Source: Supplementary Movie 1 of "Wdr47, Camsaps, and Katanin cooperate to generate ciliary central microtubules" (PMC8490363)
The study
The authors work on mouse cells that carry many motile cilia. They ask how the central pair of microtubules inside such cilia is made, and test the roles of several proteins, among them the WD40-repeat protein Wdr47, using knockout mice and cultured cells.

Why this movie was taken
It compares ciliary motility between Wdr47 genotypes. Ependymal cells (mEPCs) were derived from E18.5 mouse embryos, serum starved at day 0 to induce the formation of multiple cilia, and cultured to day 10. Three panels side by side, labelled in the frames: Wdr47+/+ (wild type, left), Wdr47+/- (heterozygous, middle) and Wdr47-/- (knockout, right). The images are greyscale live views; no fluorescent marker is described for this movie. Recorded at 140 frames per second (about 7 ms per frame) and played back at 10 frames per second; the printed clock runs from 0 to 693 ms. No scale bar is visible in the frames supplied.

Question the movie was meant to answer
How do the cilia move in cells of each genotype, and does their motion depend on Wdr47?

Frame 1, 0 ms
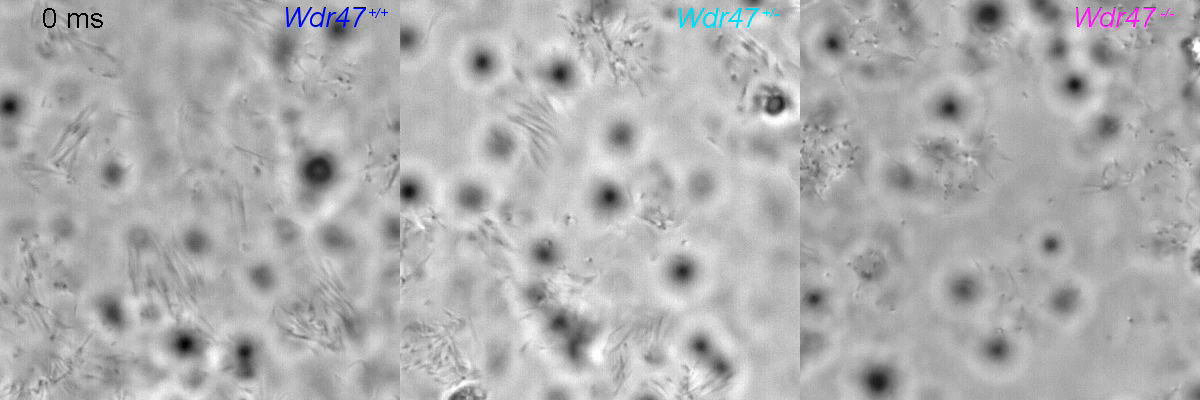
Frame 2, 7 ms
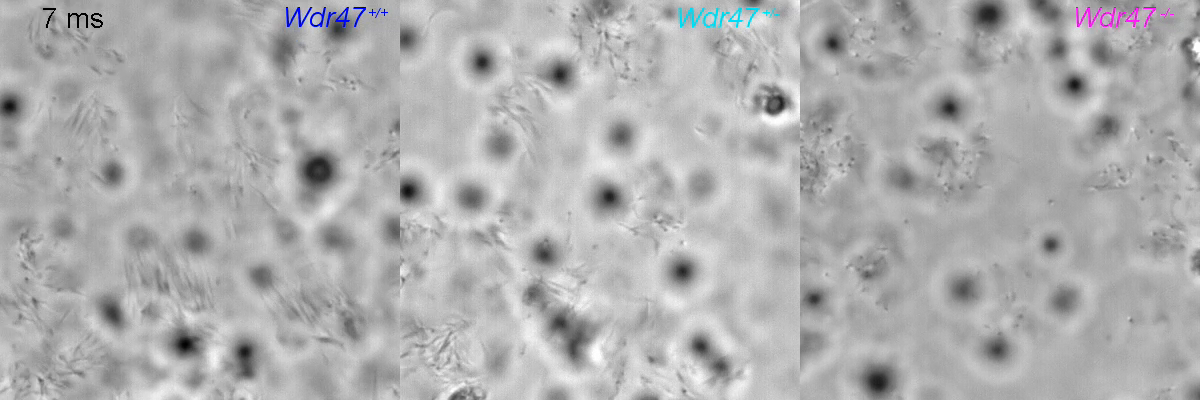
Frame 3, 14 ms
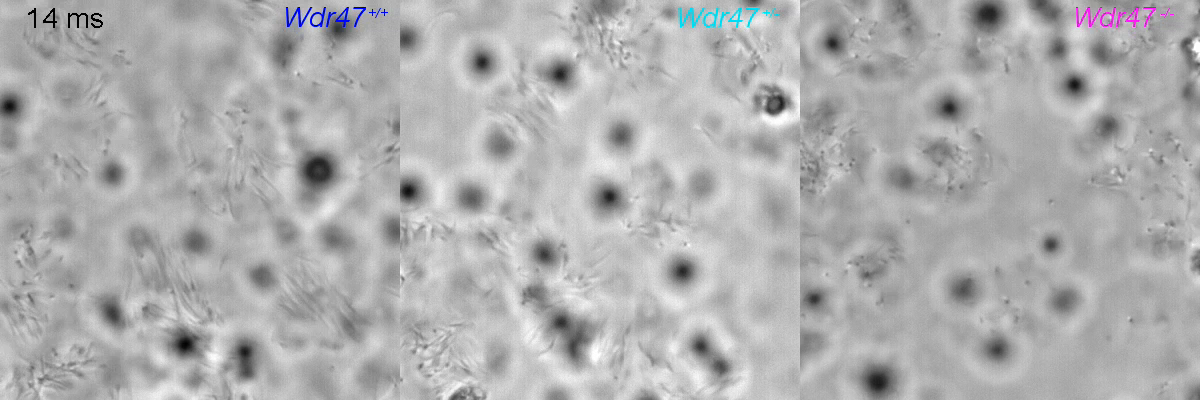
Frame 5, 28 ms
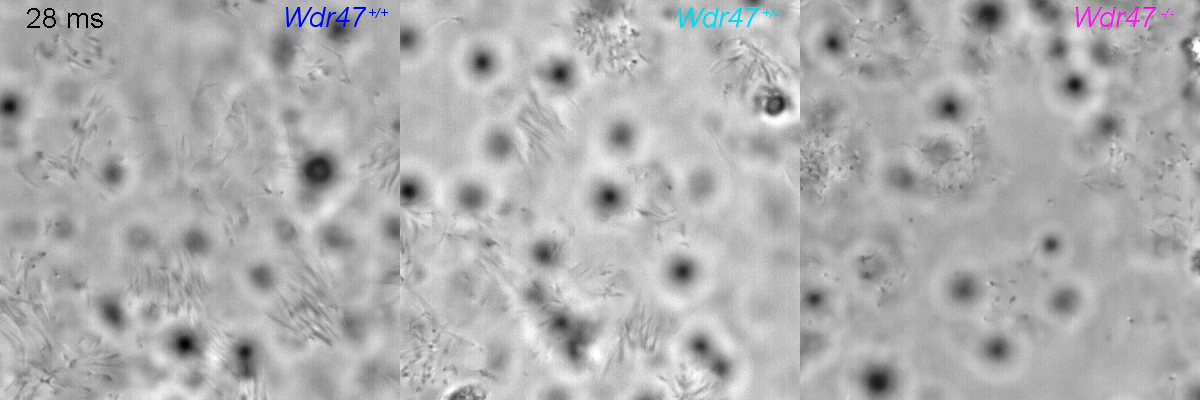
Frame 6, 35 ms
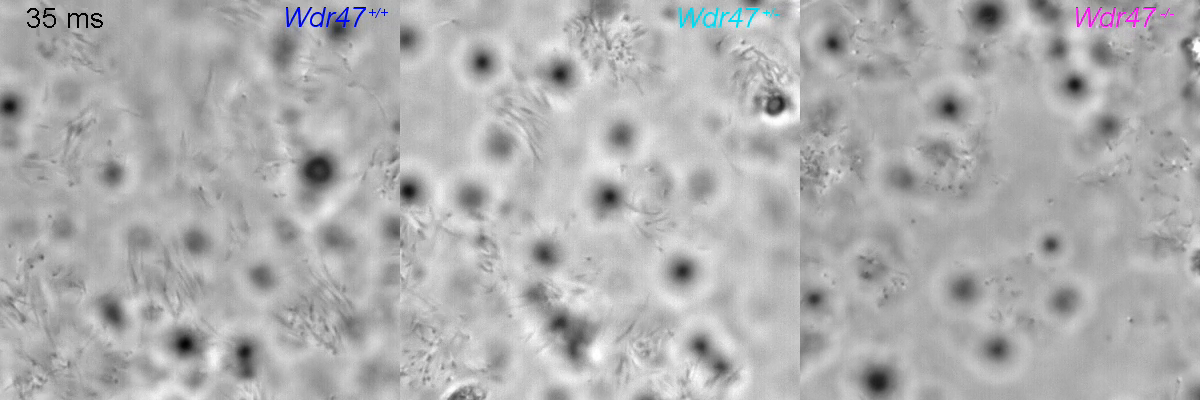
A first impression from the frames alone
Knockout cilia nearly all rotate with the same handedness, at a rate below most normal beats. Seen (my earlier notes): isolated tips circle without reversing at about 14-21 turns per second, and 36 of 37 circling sites turn clockwise as displayed. Loss of planar beating alone would allow either sense. Established: nodal 9+0 cilia, which lack a central pair, also rotate in one sense. Inference: the nine-doublet ring has an intrinsic dynein firing order that the central pair normally overrides, and turning round the ring takes longer than switching between two sides. The shared handedness goes beyond the question of whether motion depends on Wdr47.

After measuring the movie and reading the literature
Knockout cilia circle almost all one way
Brain-lining cilia that lack Wdr47, and so their two central microtubules, nearly all circle the same way on screen (36 of 37 clear sites here, 86 of 97 over four movies); one-way turning is already reported for mouse cilia missing the protein Rsph4a, and the claim that they turn more slowly than normal does not hold up.

Ependymal cilia normally sweep back and forth. Without Wdr47 they lose the two central microtubules and circle instead, which is the paper's own result. The first reader added that nearly all knockout cilia circle the same way, and more slowly than normal cilia beat.

What could not be tested comes first. The orientation of the displayed image is undocumented in what I read, so clockwise on screen cannot be turned into the sense seen from the tip. Dynein order was not imaged, and no cilium beats without neighbours.

The shared direction is real. At every moving site I measured whether the dark spot turned clockwise or counterclockwise; the method recovers known synthetic cases. In the knockout panel 36 of 37 clear sites are clockwise, while 40 more have no clear sense; wild type is 24/14 and heterozygote 10/14. Shuffling frames removes the bias, and reversing time or mirroring flips it. A lone tip can be followed by eye round a clockwise circle.

It repeats in all three other movies with a knockout control. Over the four panels 86 of 97 clear sites, and 33 of 33 blocks of field with a majority, are clockwise; normal panels give 43/38 and 16/12. Isolated sites are as biased as crowded ones, which argues against neighbours imposing the sense, although neighbouring sites in two movies do have similar frequencies. A rescued cell shows no bias, but it is one cell.

Some results are weaker. Blocking katanin in wild-type cells gives only a trend (16/8), the knockout control of Movie 2 is 31/9, and the smallest analysis window dilutes the effect (44/13). Panels with Camsap overexpression stay biased (59/15); the paper scores many of those cells as rotatory or mixed (Figs 5c, 6e), but I did not separate them.

The slower rate belongs to this field: 18 Hz against 25 Hz here, but 13-15 Hz in other knockout controls and 11-15 Hz in other wild-type panels, and equal averages in the paper. Rsph9 loss leaves frequency unchanged while Jhy loss lowers it, so the literature is divided.

Structural chirality of the nine-doublet ring is the likely cause, inferred rather than seen. It is not new in kind: trachea and ependymal cilia lacking Rsph4a are described as rotating clockwise. What remains is a count of the same behaviour after central-pair loss in Wdr47 knockout cultures, which the paper draws in one-way arrows but does not score in anything I read.

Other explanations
1. Tracking, aliasing or compression artefact (about 2%). Shuffle, reversal, mirror and synthetic tests behave; normal panels are unbiased with the same code; aliasing would need about 120 turns per second.
2. Hydrodynamic coupling sets the shared sense (about 10%). For: nearest circling sites have closer frequencies than shuffled pairs in Movies 1 and 2 (median difference 2.1 against 4.2 Hz, 1.4 against 3.4; not in Movies 3, 4), though sites of the same cilium or cell would also do this. Against: isolated sites are as biased as crowded ones, and separate cultures agree; coupling alone has no reason to choose clockwise each time.
3. Flattened three-dimensional beat seen obliquely (about 8%). Some loops are elongated, but the best are near-round.
4. For the rate: field, culture or temperature variation rather than rotation (about 80%); normal panels range from 11 to 25 Hz.

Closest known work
PMC7147805 (opened; Rsph4a knockout mice), the nearest: trachea cilia rotate clockwise, citing Shinohara et al. 2015 (not opened); ependymal cilia rotate clockwise mixed with other motion; oviduct anticlockwise in 27% of 52 cells. Same: mouse 9+2 cilia, ependyma included, rotate with a named sense. Differs: radial-spoke head loss, in tissue. Left as new: counts of the sense after central-pair loss in Wdr47-/- cultures.
PMC7382491 (opened; Rsph9 knockout): ependymal rotation, frequency not significantly changed; no sense in the passages read.
PMC12979858 (opened; Jhy knockout): ependymal rotation at lower frequency, which is a published case in favour of slower rotation; no sense in the passages read.
PMC7817014 (opened): node 9+0 cilia rotate; repeats the Rsph4a result.
PMC8048621 (abstract only): physics of helical and planar beating.

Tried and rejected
Slower rotation: true in Movie 1 (18 against 25 Hz), not in the other movies or the paper's averages. Katanin block in wild-type cells as a second route to one-handed rotation: only a trend (16/8; blocks 7/1, p=0.07), so dropped as support. Automatic counting by cell: only 3 patches qualified in Movie 1 (3 of 3 clockwise), so blocks were used. A 3 px window dilutes the bias (44/13; 100 px blocks 11/3, p=0.057). Movie 2 is weaker than the rest (31/9), and its apparently unrescued neighbour is 20/10. Absolute handedness could not be recovered.

